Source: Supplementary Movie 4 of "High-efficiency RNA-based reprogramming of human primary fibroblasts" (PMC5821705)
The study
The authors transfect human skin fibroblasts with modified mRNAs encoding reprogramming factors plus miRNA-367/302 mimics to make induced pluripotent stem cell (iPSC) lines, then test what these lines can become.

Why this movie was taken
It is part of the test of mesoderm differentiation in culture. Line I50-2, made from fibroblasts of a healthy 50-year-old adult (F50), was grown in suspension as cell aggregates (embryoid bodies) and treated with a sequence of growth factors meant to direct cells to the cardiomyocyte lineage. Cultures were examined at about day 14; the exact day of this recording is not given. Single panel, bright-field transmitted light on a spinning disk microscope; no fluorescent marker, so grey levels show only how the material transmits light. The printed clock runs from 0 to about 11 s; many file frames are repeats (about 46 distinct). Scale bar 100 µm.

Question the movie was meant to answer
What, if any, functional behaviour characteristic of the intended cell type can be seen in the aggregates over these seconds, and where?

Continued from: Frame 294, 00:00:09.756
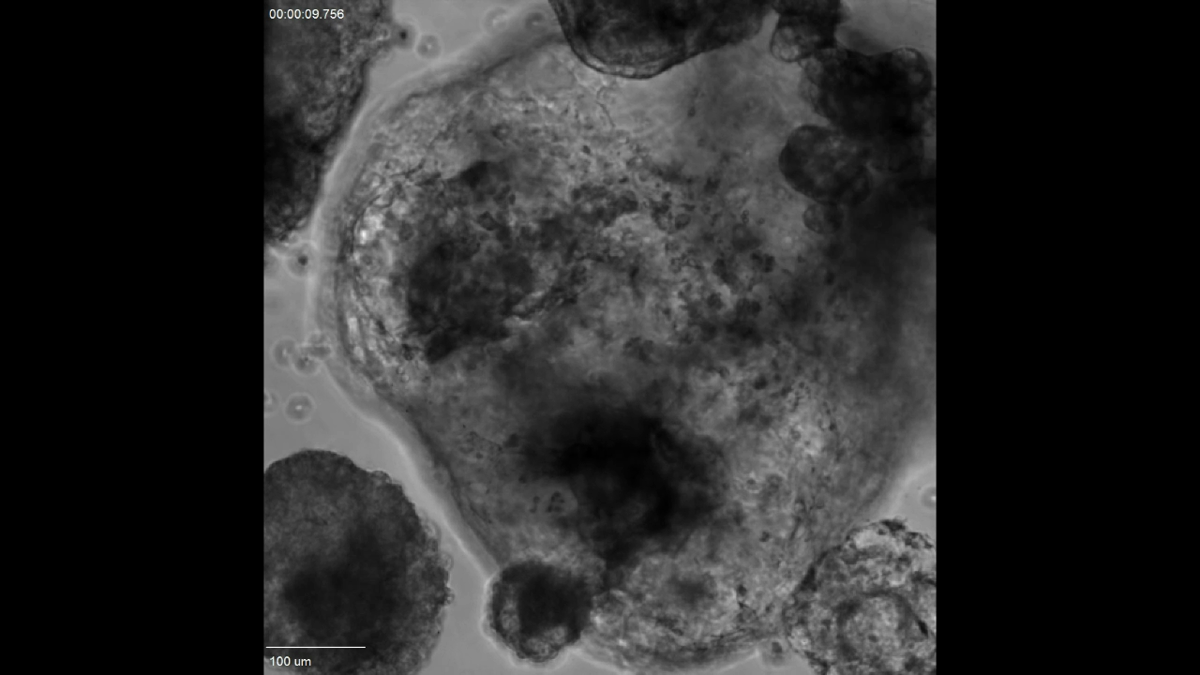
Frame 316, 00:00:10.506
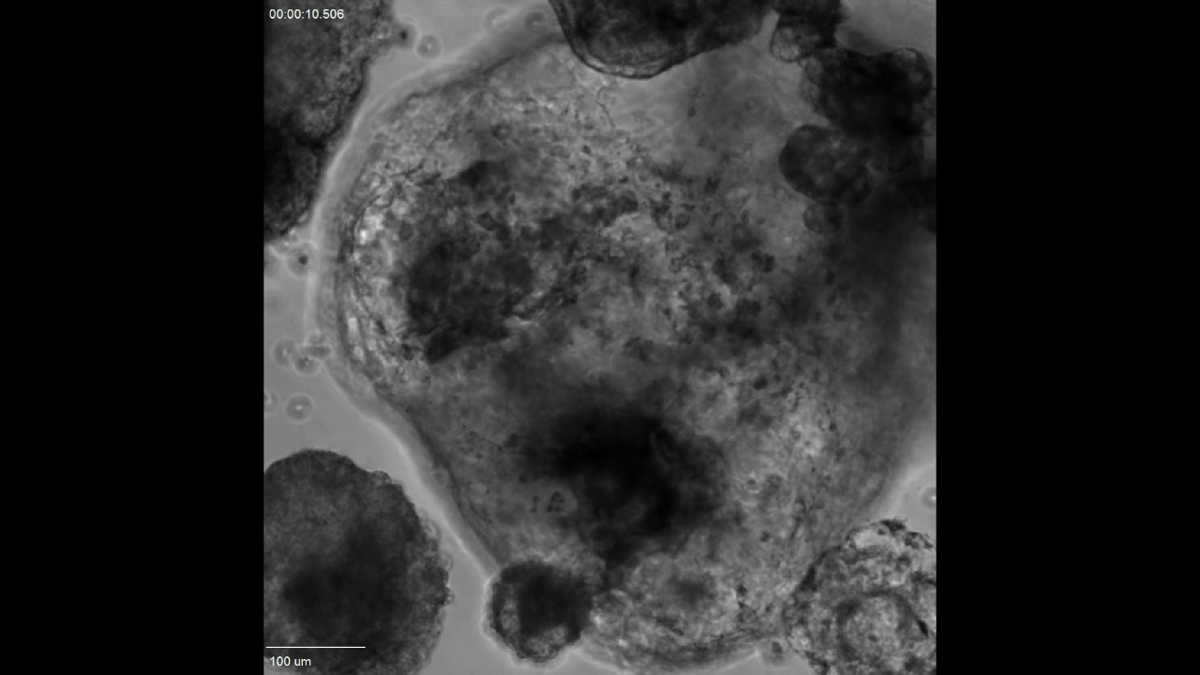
The large aggregate rests for this whole 0.75 s while its neighbour at the outer layer relaxes. Both dense masses keep their resting shape, with the ragged upper corner and open inner-lower cleft of the first. They have now been quiet for about 1 s since their fourth recoil, within the earlier pauses of nearly 2 s.

The neighbour slides from nearly 4 µm of displacement to about 1.5 µm by 10.0 s and well under 1 µm by 10.5 s. It lets go more slowly than the large aggregate, taking about a second. The return resembles the one at the start of the movie; matching the two puts its pulls about 9.5 s apart, or roughly six per minute if that single interval is typical.

So a second site does fire, out of step and much less often. If both aggregates contain cardiomyocytes, each probably has its own pacemaker, with too little electrical coupling across their contact to synchronise them. The second dense mass inside the large aggregate, by contrast, moves only with the first, as expected for cells sharing one trigger.

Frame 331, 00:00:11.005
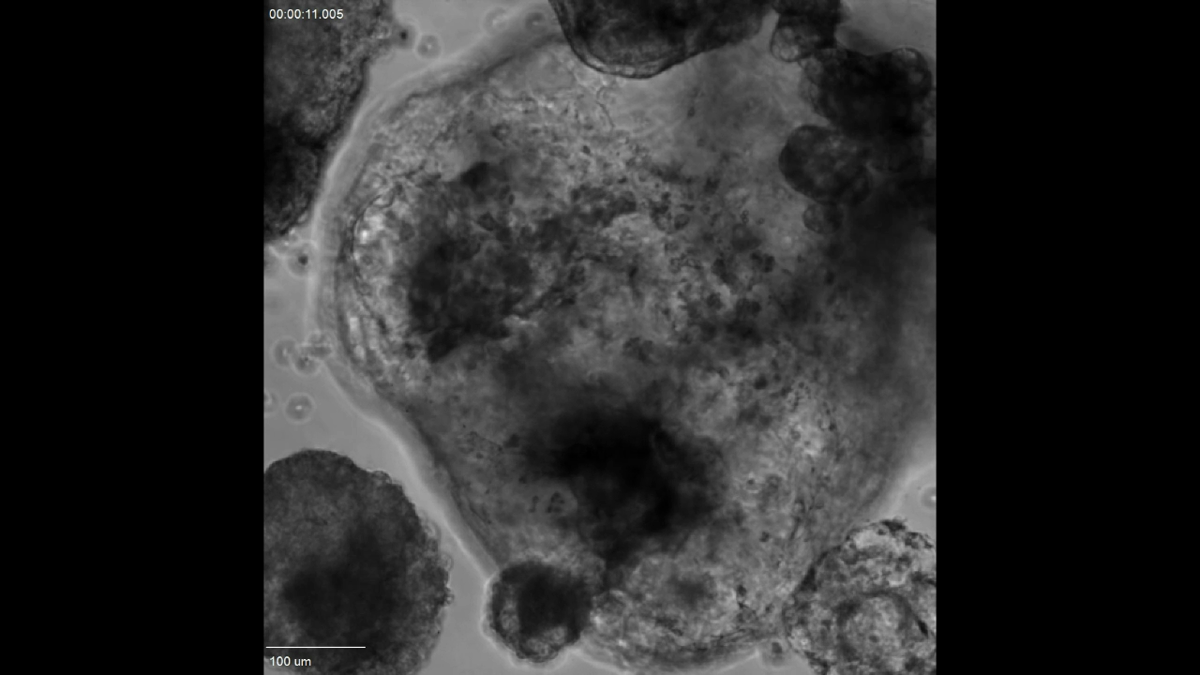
The large aggregate fires a fifth time, after resting through 10.76 s, and is caught partway. By 11.0 s the first dense mass's upper rim and lower tip have pulled in about 2 µm, half their usual travel, and its upper corner is rounding up. The second dense mass closes too, having covered about 40% of its travel against 47% for the first. It was also slightly behind at 1.0 s, which would fit spread from the first site to the second within tens of milliseconds, though this is near the limit of what can be measured. The neighbour at the outer layer stays near rest.

The pull comes slightly before the 11.25 s I predicted. Allowing for how far each pull had progressed when sampled, the four intervals run about 2.7, 2.5, 2.5 and 2.4 s, averaging 2.5 s or 24 per minute; recoil times shorten in the same way. The pacemaker is probably quickening slightly, perhaps from warming or other change in its surroundings. Overall, the aggregate shows local, spontaneous, rhythmic contraction typical of immature cardiomyocytes, although identity and electrical activity remain inferred. Recoil from this beat is not yet seen.

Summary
The large embryoid body behaves as a mixed tissue with two contractile sites that beat together: a dense mass near the outer layer and a second, darker mass centred some 250 µm away. With each beat both are drawn toward their own centres, by up to about 4 µm at the rim of the first and 3 µm at the second, while the tissue between them hardly moves. They peak about a quarter second later, slip back slightly, then recoil. Pulls are first seen near 1.0, 3.75, 6.25, 8.75 and 11.0 s, and recoils near 1.75, 4.5, 7.0 and 9.5 s. Each complete contraction lasts about 0.75 s in a cycle of about 2.5 s, or 24 per minute; the intervals shorten slightly, from about 2.7 to 2.4 s. The fifth pull is half complete at 11.0 s, where the clock stops.

A neighbouring aggregate pressed against the outer layer moves to its own, slower rhythm. It is displaced when the movie opens, relaxes by about 1 s, stays still through three beats of the large aggregate, then shifts about 5 µm between 9.0 and 9.5 s and relaxes over the next second.

The likely mechanism, known from other iPSC-derived cardiomyocytes, is spontaneous depolarisation in pacemaking cells, spread through gap junctions, calcium entry and release, sarcomere shortening, then calcium removal and elastic recoil. Voltage, calcium and sarcomeres are not seen here.

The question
The aggregates show spontaneous, rhythmic, reversible contraction, the behaviour expected of cardiomyocytes. In the largest aggregate it arises at two dense masses in step. The neighbour at its outer layer probably contracts as well, about once in 9.5 s, but with one full event and the end of another its rhythm is not established. The outer layer follows each beat by only about half a micrometre and other aggregates by little more than that at most, ruling out drift.

The movie answers the behavioural question clearly: compare rest at 2.25, 5.0 and 8.25 s with contraction at 1.25, 4.0, 6.5 and 9.0 s, and recoil at 4.5, 7.0 and 9.5 s. It answers the identity question only partly. Speed and rhythm favour cardiomyocytes over smooth muscle, but transmitted light cannot prove cell type, maturity or how many cells contract.

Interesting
First, contraction is held for about 0.5 s, slips slightly, then releases quickly. This could reflect long action potentials and slow calcium removal in immature cells, or tissue elasticity. The sequence is fairly secure, its cause uncertain. Fast imaging of calcium or voltage alongside motion, with and without SERCA inhibition, would test it.

Second, the second dense mass shortens toward its own centre, its near edge moving away from the first, so it is probably contracting rather than being tugged. It seems to start tens of milliseconds later, which would fit electrical spread, perhaps through cardiomyocytes or through fibroblasts, which can synchronise separate networks in other cultures (PMC3123623). I favour coupling, with moderate confidence. Calcium imaging while blocking contraction with blebbistatin would test it, since coupled cells would still flash.

Third, the neighbour at the outer layer fires out of step despite touching the large aggregate. Non-contractile cells of the outer layer may insulate the two, or the contact may be too recent for gap junctions; most of this aggregate is out of view, so a pull from outside is not excluded. A wider field with voltage imaging, plus staining for cardiac troponin T and connexin 43 across the contact, would help.

